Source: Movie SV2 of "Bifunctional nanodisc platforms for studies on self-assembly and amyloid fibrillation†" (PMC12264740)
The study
The authors use two kinds of lipid nanodisc (4:1 DMPC:DMPG, about 10 nm across by light scattering), one encircled by the peptide 4F and one by the polymer PMA, and test how each affects the assembly of hIAPP, a peptide hormone linked to type-2 diabetes.

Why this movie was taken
SV1 and SV2 are the controls, nanodiscs on mica without hIAPP; SV2 is most likely the 4F-nanodiscs, though the belt type is not labelled. This is cell-free high-speed atomic force microscopy, a single panel with no fluorescent marker. The gold-brown scale presumably shows surface height, brighter being higher. The printed clock runs from 0.00 to 156.75 s, about 0.75 s per frame. Scale bar 50 nm.

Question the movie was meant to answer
What do the particles on mica look like in size, shape and spacing, and does the surface change during imaging?

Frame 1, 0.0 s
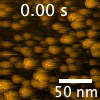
Each rounded particle is probably a nanodisc, a patch of DMPC/DMPG bilayer whose greasy rim is shielded from water by a belt. If this is the 4F sample, several short amphipathic helices line that rim, and because no covalent loop closes the belt, such discs are known to exchange lipids and sometimes fuse. The DMPG gives the bilayer negative charge, which in other work attracts positively charged hIAPP. No peptide is present here, so this control asks what the discs do by themselves on mica, before any assembly could be blamed on amylin.

At the start, the discs already crowd the surface as discrete, rounded bodies separated by lower gaps, with no fibrils and no continuous bilayer. The smaller ones measure roughly 10–15 nm across, near the light-scattering size once tip broadening is allowed for, while others approach 20 nm. The taller, wider particles could be larger discs, stacked discs or lipid aggregates; height alone cannot separate these. Several touch in lobed clusters with their outlines still partly distinct, suggesting contact rather than completed fusion. Adsorption looks uneven, with sparse patches beside crowded ones. Trailing along the scan lines blurs edges, so elongation is not evidence of disc shape. Whether the discs are firmly held or mobile needs later frames.

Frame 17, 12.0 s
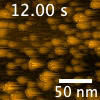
The nanodiscs appear firmly held to the mica. Nearly the whole population shifts together by about 9 nm while neighbours keep their spacing, so this is stage drift rather than disc diffusion. Discs that seem to appear or vanish at the edges are mostly carried in or out of view. This partly answers the earlier question: over 12 s most discs do not wander independently. How the charged bilayer holds on is not shown; cations bridging DMPG to the negatively charged mica are a plausible guess.

The touching discs are less settled. In the large cluster, the lobes look more merged at 6 s, but separate upper and lower bodies are distinct again at 9.75 s. That reversal suggests flexing or small shifts between partners in contact, or tip-induced distortion, rather than completed fusion. Small isolated discs show no sustained growth, and no fibrils or spreading bilayer form. Longer streaks behind the tall particles probably reflect poorer tip tracking, not stretching.

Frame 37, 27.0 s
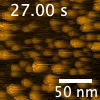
The nanodiscs remain a stable, anchored population: nearly all of them shift together by about 7 nm over 15 s, so drift continues, slightly slower than before, while neighbours keep their spacing. Small discs are neither lost nor absorbed by larger ones. The small disc beside the tall particle stays a separate body, which argues against rapid fusion or uptake there.

The large cluster keeps its upper and lower bodies, and the boundary between them is clear again by the end. The other touching pair also stays two-lobed throughout. This strengthens the contact-without-fusion reading. Probably the belts still shield the bilayer rims, and repulsion between DMPG headgroups may help keep neighbours apart; adhesion to mica could also limit the rearrangement fusion requires. Lipids could still exchange between discs unseen, since balanced exchange would leave size and height unchanged. The tall particle's changing streaks flicker between scans and do not show growth. No fibrils or continuous bilayer form.

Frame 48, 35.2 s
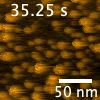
The nanodiscs show no net reorganisation over these 8 s. The population is again carried together by about 4 nm, at roughly the same drift rate as in the last interval, while neighbours keep their relative positions, so adhesion to mica still outweighs any tendency to diffuse.

Small discs do flicker. One member of a close pair nearly fades at 28.5 s but returns in place by 30 s, so neither permanent detachment nor absorption by its neighbour explains the dip. Brief tip-induced compression or imperfect tracking is likelier. Material appears to bridge the tall particle and the disc above it around 31.5–32.25 s, then they separate again, which argues against lasting fusion. The pair's members later lie at a slightly different angle, perhaps from a small pivot, but the shift of 1–2 nm is within scan noise.

The touching clusters keep their lobes. Probably the rim-covering belts remain effective, although lipid or belt exchange could still pass unseen.

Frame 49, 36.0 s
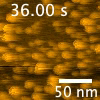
The nanodiscs stay where they were, and the surface has not gained material in this single 0.75 s scan. Gaps and discs brighten together across the upper two-thirds of the field, and the rise drops by about half or more along one scan line beside the tall central particle, with a weaker, uneven rise below it. A bilayer spreading between discs, or fresh lipid adsorbing, should advance from particular edges and fill gaps irregularly, so a jump in the height baseline, perhaps from a brief tip disturbance, is much likelier. Apparent heights on either side of that line therefore cannot be compared.

Individual discs remain recognisable within the brighter region, and neighbours keep their spacing while the population shifts together by roughly 1–2 nm. The upper lobes of the large cluster and a small pair near the tall discs look less separated, but one disturbed scan cannot show fusion, especially after earlier reversals. Adhesion to mica evidently survived whatever caused the jump. Whether any contacts changed needs later scans.

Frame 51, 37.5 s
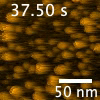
The nanodiscs come through the disturbance with their arrangement intact, and the apparent gain in height reverses. By 36.75 s the gaps have darkened again over much of the field, with a weaker step left along a scan line just above the tall central particle; by 37.5 s the low background is restored throughout. Lipid that had spread between discs would have to leave every gap within 1.5 s while sparing the discs, so this strongly supports the baseline-jump reading.

With contrast restored, the small pair beside the tall particle again shows two bodies, and the large cluster keeps distinct upper and lower parts. A diagonal strand that looked continuous at 36 s now breaks into separate small bodies, probably neighbouring discs or lipid fragments rather than a fibril. One small member of a close pair has faded, but earlier dips recovered, so loss is unproven. Most neighbours keep their spacing to within 1–2 nm: adhesion to mica still holds them, and no lasting fusion is evident.

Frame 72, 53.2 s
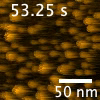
Most nanodiscs remain anchored and separate, but two show that the hold is not absolute. At 38.25 s a small disc resting against a larger neighbour, in the upper right of the field, jumps about 7 nm between one scan and the next, so its centre goes from about 9 to 14 nm from that neighbour's, and it stays in the new spot. Tip distortion should hit its neighbours too, and they keep their places, so a weakly held disc hopping between two sites is likelier; the tip may have pushed it. Near 46 s a disc on the far side of the tall central particle also shifts by 3–4 nm toward it and remains there.

The small disc left in doubt at 37.5 s was not lost: it is distinct again by 40.5 s, dims around 48–51 s, then returns beside the same neighbour, which fits a soft disc that the tip sometimes compresses or tracks poorly. Contacts are similarly reversible. Two tall particles near the edge blur into one column at 48 s, but their boundary returns by 51 s, and a large cluster that looks merged around 45 s separates again.

Common drift is roughly 5 nm over 16 s, with no fibrils or spreading bilayer.

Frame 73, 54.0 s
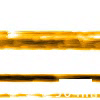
The nanodiscs cannot be followed over most of the field in this 0.75 s scan, and nothing suggests that they rearranged. The apparent height saturates in broad bands that span the full width and begin and end along scan lines. Spreading bilayer or adsorbing lipid would not respect those lines, so a larger mechanical or feedback disturbance than the one at 36 s is much likelier.

Where height stays readable, traces of the discs persist. The tall particle near the left edge and two discs right of centre in the middle rows still interrupt their scan lines close to their earlier positions, all displaced the same way by roughly 4 nm. That common shift fits a jolt between tip and stage, with these discs still held to the mica, though one distorted scan makes the distance uncertain. Discs under the saturated bands could have been dislodged, compressed or fused, so their fate must await restored contrast.

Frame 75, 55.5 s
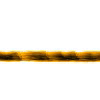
The nanodiscs outlast the first part of the jolt as separate bodies. At 54.75 s many rounded discs, with gaps between them, reappear wherever the height scale is not saturated, including in rows that were unreadable at 54.0 s. This partly answers the question left open there: the population was not swept off the mica or melted into a continuous bilayer. Touching discs are too clipped to judge for fusion.

The baseline rises and falls about three times within that one scan, affecting discs and mica together. Lipid could not spread and retract across every gap several times a second, so tip–stage motion or feedback instability remains the likely cause.

By 55.5 s the disturbance is worse. Only one narrow band stays readable, and the few raised patches in it, some with slanted edges, probably mark discs but cannot be matched securely to earlier ones. Whether any discs were displaced or compressed in this last scan is unknown.

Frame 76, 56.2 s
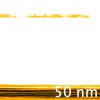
The nanodiscs are essentially unreadable in this scan, so their state is unknown rather than changed. Most rows saturate. In one thin strip near the top, patches of lower apparent height are broken by higher gaps, which could be mica between discs, but the strip is too thin to outline or match any of them.

The wider readable band at the bottom shows only smooth streaks running the full width, without disc-sized bumps. Discs swept away or melted into a flat bilayer could also look featureless, but the height swings from line to line across the whole width, which neither would cause. More likely the tip is tracking poorly or has briefly lost contact there. If it lifted off, the discs below were probably spared; if it pressed down, soft bilayers could have been deformed or dislodged. Only restored contrast can tell which.

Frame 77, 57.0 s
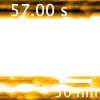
The nanodiscs remain mostly hidden, but relief is returning in the lowest rows, which were smooth streaks at 56.2 s. Uneven raised patches separated by lower gaps now interrupt the lines there, so something still stands above the mica. Discs that stayed adhered are the likeliest source, which weakens the idea that this strip was swept clean or flattened into a bilayer. The patches are too clipped and stretched to count, match to earlier discs or judge for fusion. One flat bar with abrupt ends is probably a tip-tracking jump, not an elongated disc or fibril.

The streaks have moved to the top rows. If each scan runs downward, they continue the streaks that ended the last one, making a single brief spell of poor tip contact that crossed from one scan into the next. A lasting change in the lipid would instead have stayed in place. The discs under the saturated middle remain unknown.

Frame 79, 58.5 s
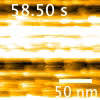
At least some nanodiscs are still on the mica in their old arrangement, because recognisable relief returns as the disturbance eases. Much of the lower half, largely saturated at 57.0 s, is now readable. Two raised bodies in the dark band match the tall central particle and the large disc beside it, in their earlier order and spacing, and another below and to the left, with a rounded edge and streaked tail, also fits a body seen before the jolt. All are displaced the same way by about 8–12 nm, which points to an offset between tip and stage rather than discs sliding separately.

The top strip, mostly smooth streaks at 57.0 s, now holds a rounded bump about as wide as a disc, which supports a temporary loss of tip contact there over lasting flattening. Full-width height bands persist and much of the upper middle remains clipped, after a scan at 57.75 s that was almost wholly saturated, so feedback has not fully recovered. Wholesale removal or melting into one bilayer is therefore unlikely where the surface can be read, but losses, displacements or fusions remain possible under the clipped rows and among the small discs.

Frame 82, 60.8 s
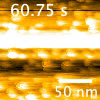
The nanodiscs have largely survived the jolt as separate, adhered bodies. After two mostly saturated scans, most of the field is readable by 60.75 s, and rounded discs with lower gaps between them fill the rows above and below one remaining clipped band.

Position gives the strongest evidence. The tall central particle and the large disc beside it, about 28 nm apart in the dark lower-middle strip, appear at 58.5 s, in the brief readable strip at 60.0 s and again now, keeping their spacing while they move together by a few nanometres or more between scans. The tailed body lower left also returns within about 3 nm of its place at 58.5 s, and the discs above the clipped band lie within about 2 nm of their places before the jolt. Detachment and replacement by new discs would hardly restore this layout, so adhesion to mica probably outlasted the tip disturbance, at least for these discs.

A close pair near the left edge still has two lobes, arguing against general tip-driven fusion. The tall column near the right edge is too clipped to judge. Losses or mergers under the saturated band remain possible.

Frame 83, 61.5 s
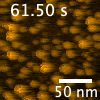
The nanodiscs come through the jolt as a crowded field of separate, adhered bodies. With the height baseline restored everywhere, the band that was saturated at 60.8 s now shows rounded discs with low gaps between them, including several small ones, so no bilayer or fused patch had formed under it.

Contacts also survive. The tall column near the right edge, unreadable before, resolves into two stacked bodies with a clear boundary, and the close pair at left keeps both lobes. Probably the rim belts and adhesion to mica together resist mechanically forced merging.

Discs above the old band sit where they did one scan earlier, those just below it appear shifted by about 2–3 nm and those lower down by about 4–6 nm. Because nearby discs shift together and the offset grows along the scan, distortion of the previous disturbed scan is likelier than discs sliding. Across the whole jolt, from 53.25 s, the layout has moved by only about 2 nm as a unit. Large-scale removal is now ruled out, but loss of an occasional small disc is not.

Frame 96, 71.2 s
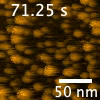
The nanodiscs settle back into their pre-jolt behaviour: an anchored population, carried together by about 8 nm over 9.75 s while most neighbours keep their spacing. Drift is faster than just before the disturbance and close to the rate at the start, so the instrument was probably still relaxing. No delayed spreading or fusion follows.

The close pair near the left edge keeps two bodies. The upper one bears a small side lobe that broadens by 64.5–66.0 s, narrows to a speckled tail at 68.2 s and returns, probably a loosely held small disc or lipid fragment that the tip disturbs. Below the pair, two discs that looked joined at 61.5 s now stand apart, another sign of contact without fusion.

One faint small disc, in the upper part of the field beside a brighter neighbour, is no longer distinct. Compression, detachment or a shift toward the disc above could explain this, and earlier recoveries leave loss unproven.

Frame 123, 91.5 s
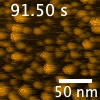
Most nanodiscs stay anchored while their common drift slows: they move together by only about 3–4 nm over 20 s and keep their spacing. One small disc is an exception. Resting about 14 nm from a larger neighbour since its jump at 38.25 s, it returns at 81.75 s, within one scan, to its old site about 9 nm away. A disc that switches between the same two places while those around it stay put is probably loosely held beside a preferred contact, although the tip could supply the push. It returns to touch rather than to fuse.

A rise of the whole background at 75.0 s is gone in the next scan without leaving lipid in the gaps, so it repeats the earlier baseline jumps.

Beside the upper body of the close pair, a smeared shoulder resolves into a small disc, blurs around 81 s, and is distinct again at 88.5–91.5 s. It was therefore probably a neighbour in loose contact, not lipid leaking from the larger disc. The lobe on the opposite side has flickered throughout. At 91.5 s, material seems to bridge the tall central particle and the disc above it; this could be a small disc in the gap, or the start of a merger, but earlier bridges reversed.

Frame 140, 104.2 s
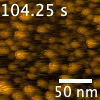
The nanodisc layer begins to change. In the gap between the tall central particle and the large disc beside it, which had stayed low, a small body about 9 nm wide appears at 99.75 s, is fully visible by 100.5 s and remains at 104.25 s. So abrupt an arrival in a gap the tip had been reading clearly, with both neighbours still in place, suggests a disc that landed from solution or was moved there, rather than lipid seeping out of a neighbour. Which of these it was cannot be seen.

From about 98–99 s the contrast between discs and gaps also starts to slip, by roughly 10% by the end, for large and small discs alike and after some 95 s of near constancy. It is too small to interpret yet.

The population stays adhered and is carried together by about 7 nm, faster than in the previous interval. The right-hand tall pair is being carried out of view, not lost. The material between the tall central particle and the disc above it did not become a merger: a gap separates them again by 97.5 s. The close pair looks more joined at 99.75 s, then its boundary returns, and its upper body ends slanted because the side lobe is prominent again.

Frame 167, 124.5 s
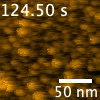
The nanodiscs keep their places but stand out less and less from the surface between them. Since 104.25 s the larger discs have lost about a fifth of their apparent height above the gaps, and the smallest nearly a third, in a steady decline unlike the earlier flickers. Three causes fit: low material filling the gaps, gradual loss or flattening of discs, or a change at the tip. The raised look of the background cannot decide, because the average level of each image stays constant and gaps must look higher if discs look lower. Longer trailing streaks, expected of poorer tracking, do not develop.

The small body that arrived beside the tall central particle persists. It is lower than at first and leans against the large disc, but it still stands above the gaps around it, so it was not a tracking flicker. A few other faint bumps show in gaps that were empty earlier, which would fit more small discs or fragments settling.

Most of the population moves together by about 6 nm over 20 s. The close pair keeps its two bodies; the side lobe fades at 117.75 s, partly returns at 121.5 s and fades again, which supports a soft, loosely held neighbour. The two discs below the pair stay apart.

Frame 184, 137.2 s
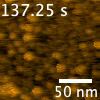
The larger nanodiscs still behave as an anchored population of separate bodies, while the small ones continue to sink toward the level of their surroundings. Disc height above the gaps falls further, to a little under 60% of its steady early value for the larger discs and about 40% for the smallest. The upper right of the field, full of small discs a minute ago, is becoming almost even. Many faint bumps remain at their old positions, so the small discs have not all been swept away. A low layer building up between the discs, from lipid or from newly settled small discs, would hide small discs before tall ones; gradual flattening of discs or a change at the tip remains possible.

Landmarks across the field, including the close pair, the tall central particle and the disc above it, move together by about 10 nm over 12.75 s and keep their spacing to within about 2 nm. Drift is therefore faster again, and its rate has risen and fallen too often to suggest a simple relaxation after the jolt.

The close pair's side lobe returns at 130.5 s, nearly disappears at 135.0 s and is partly visible again by the end. Material seems to join the pair at 132.75 s, but the boundary is clear by 135.0 s, so contact again falls short of lasting fusion. A low gap still separates the tall central particle from the disc above it.

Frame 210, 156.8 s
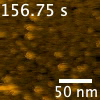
The nanodisc layer ends clearly different from how it began: mainly the larger discs stand out above a nearly even surface. Over these 19.5 s the larger discs fall to a little under half of their early height above the gaps and the smallest to about a quarter. The surviving discs also look narrower, not wider, and trail less along the scan. A blunted tip should broaden them and poor tracking should lengthen their trails, so filling of the gaps by low material, leaving only the tops of tall discs exposed, is now the likeliest reading. The filler could be lipid from discs that opened onto the mica, or small discs packed into the gaps. Gradual disc flattening, detachment or a changed tip force cannot be excluded. Faint bumps persist at many old sites, so outright removal of every small disc is unlikely.

The discs that remain stay anchored, moving together by only about 3 nm. In the close pair, material bridges the two bodies at 144.0 s, but the boundary is back by 147.0 s; the side lobe comes and goes and is faint at the end. The disc above the tall central particle shrinks unevenly, with the gap between them kept. The bright bar on the cluster that drift carried into view follows scan lines and is probably a tracking jump.

No fibrils form and no lasting fusion is proven, but without hIAPP this surface is not unchanging.

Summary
Each nanodisc is probably a DMPC/DMPG bilayer patch whose hydrophobic rim is shielded by a belt, likely 4F. Adhesion to mica, perhaps through cations bridging DMPG to the surface, holds nearly all of them in place. From 0 s they form a crowded, uneven layer of separate or touching bodies. Shared drift carries them together by about 50 nm over the movie, while the tall central particle and the large disc beside it stay about 28–31 nm apart (0.0, 37.5, 71.2, 156.8 s).

Contacts blur and separate repeatedly without proven lasting fusion. One small disc jumps about 7 nm at 38.25 s and returns at 81.75 s. A brief baseline jump at 36.0 s reverses by 37.5 s. A larger disturbance, most likely mechanical, hides most discs from 54.0 to about 60 s, but the same layout is back by 61.5 s. Disc contrast is steady until about 95 s. A small body appears in an empty gap at 99.75 s, and from about then contrast falls continuously, until at 156.8 s mainly the larger discs stand out, at a little under half of their early height above the gaps.

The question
The movie answers partly. Frames at 0.0, 37.5 and 71.2 s show the discs best: rounded bodies, the smaller about 10–15 nm across and others near 20 nm, including tip broadening. Spacing is uneven, from touching clusters to sparse patches. Streaking prevents judging true shape, and without a height scale discs cannot be told from stacks or aggregates.

Does the surface change? For about 95 s, hardly: apart from the hopping disc and a few small shifts, the layout holds, even through the jolt. After that it does. Large discs keep their positions to the end, but the smallest lose about three-quarters of their height above the gaps. No fibrils or proven fusion appear. A control that changes by itself matters for reading any hIAPP movie: loss of visible discs after amylin is added need not be caused by amylin. Belt type cannot be read from the images.

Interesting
1. The gaps seem to fill from about 99 s. Large and mid-sized discs lose a similar amount of apparent height, and their outlines narrow, which fits a low layer rising between them better than a blunted or poorly tracking tip. The companion control, also discs on mica, fades in the same way but over about 20 minutes, so the effect is not peculiar to this field. In other work, lipid discs (bicelles) adsorbed on silica rupture into a supported bilayer with some discs left intact (PMC7427796); something similar is possible here, as is packing by newly settled small discs. I am confident of the change and only moderately of its cause. The display holds each image's average level steady, so absolute heights, a lower-force rescan and a previously unscanned area are needed.

2. One small disc hops between the same two sites, about 9 and 14 nm from its larger neighbour, while the discs around it stay put. It occupies the second site for 43 s. I am fairly confident that this is one disc moving, but not whether heat or the tip moves it. Comparing dwell times at different tip forces would tell.

3. Touching discs stay distinct for the whole movie: the close pair keeps two bodies about 13 nm apart from 37.5 to 156.8 s, while its side lobe fades and returns. Belts, charge repulsion or adhesion to mica could block merging. I am fairly confident that no complete fusion occurred there, but not why. Varying DMPG content and salt, and measuring lipid mixing by FRET in solution, would test this.

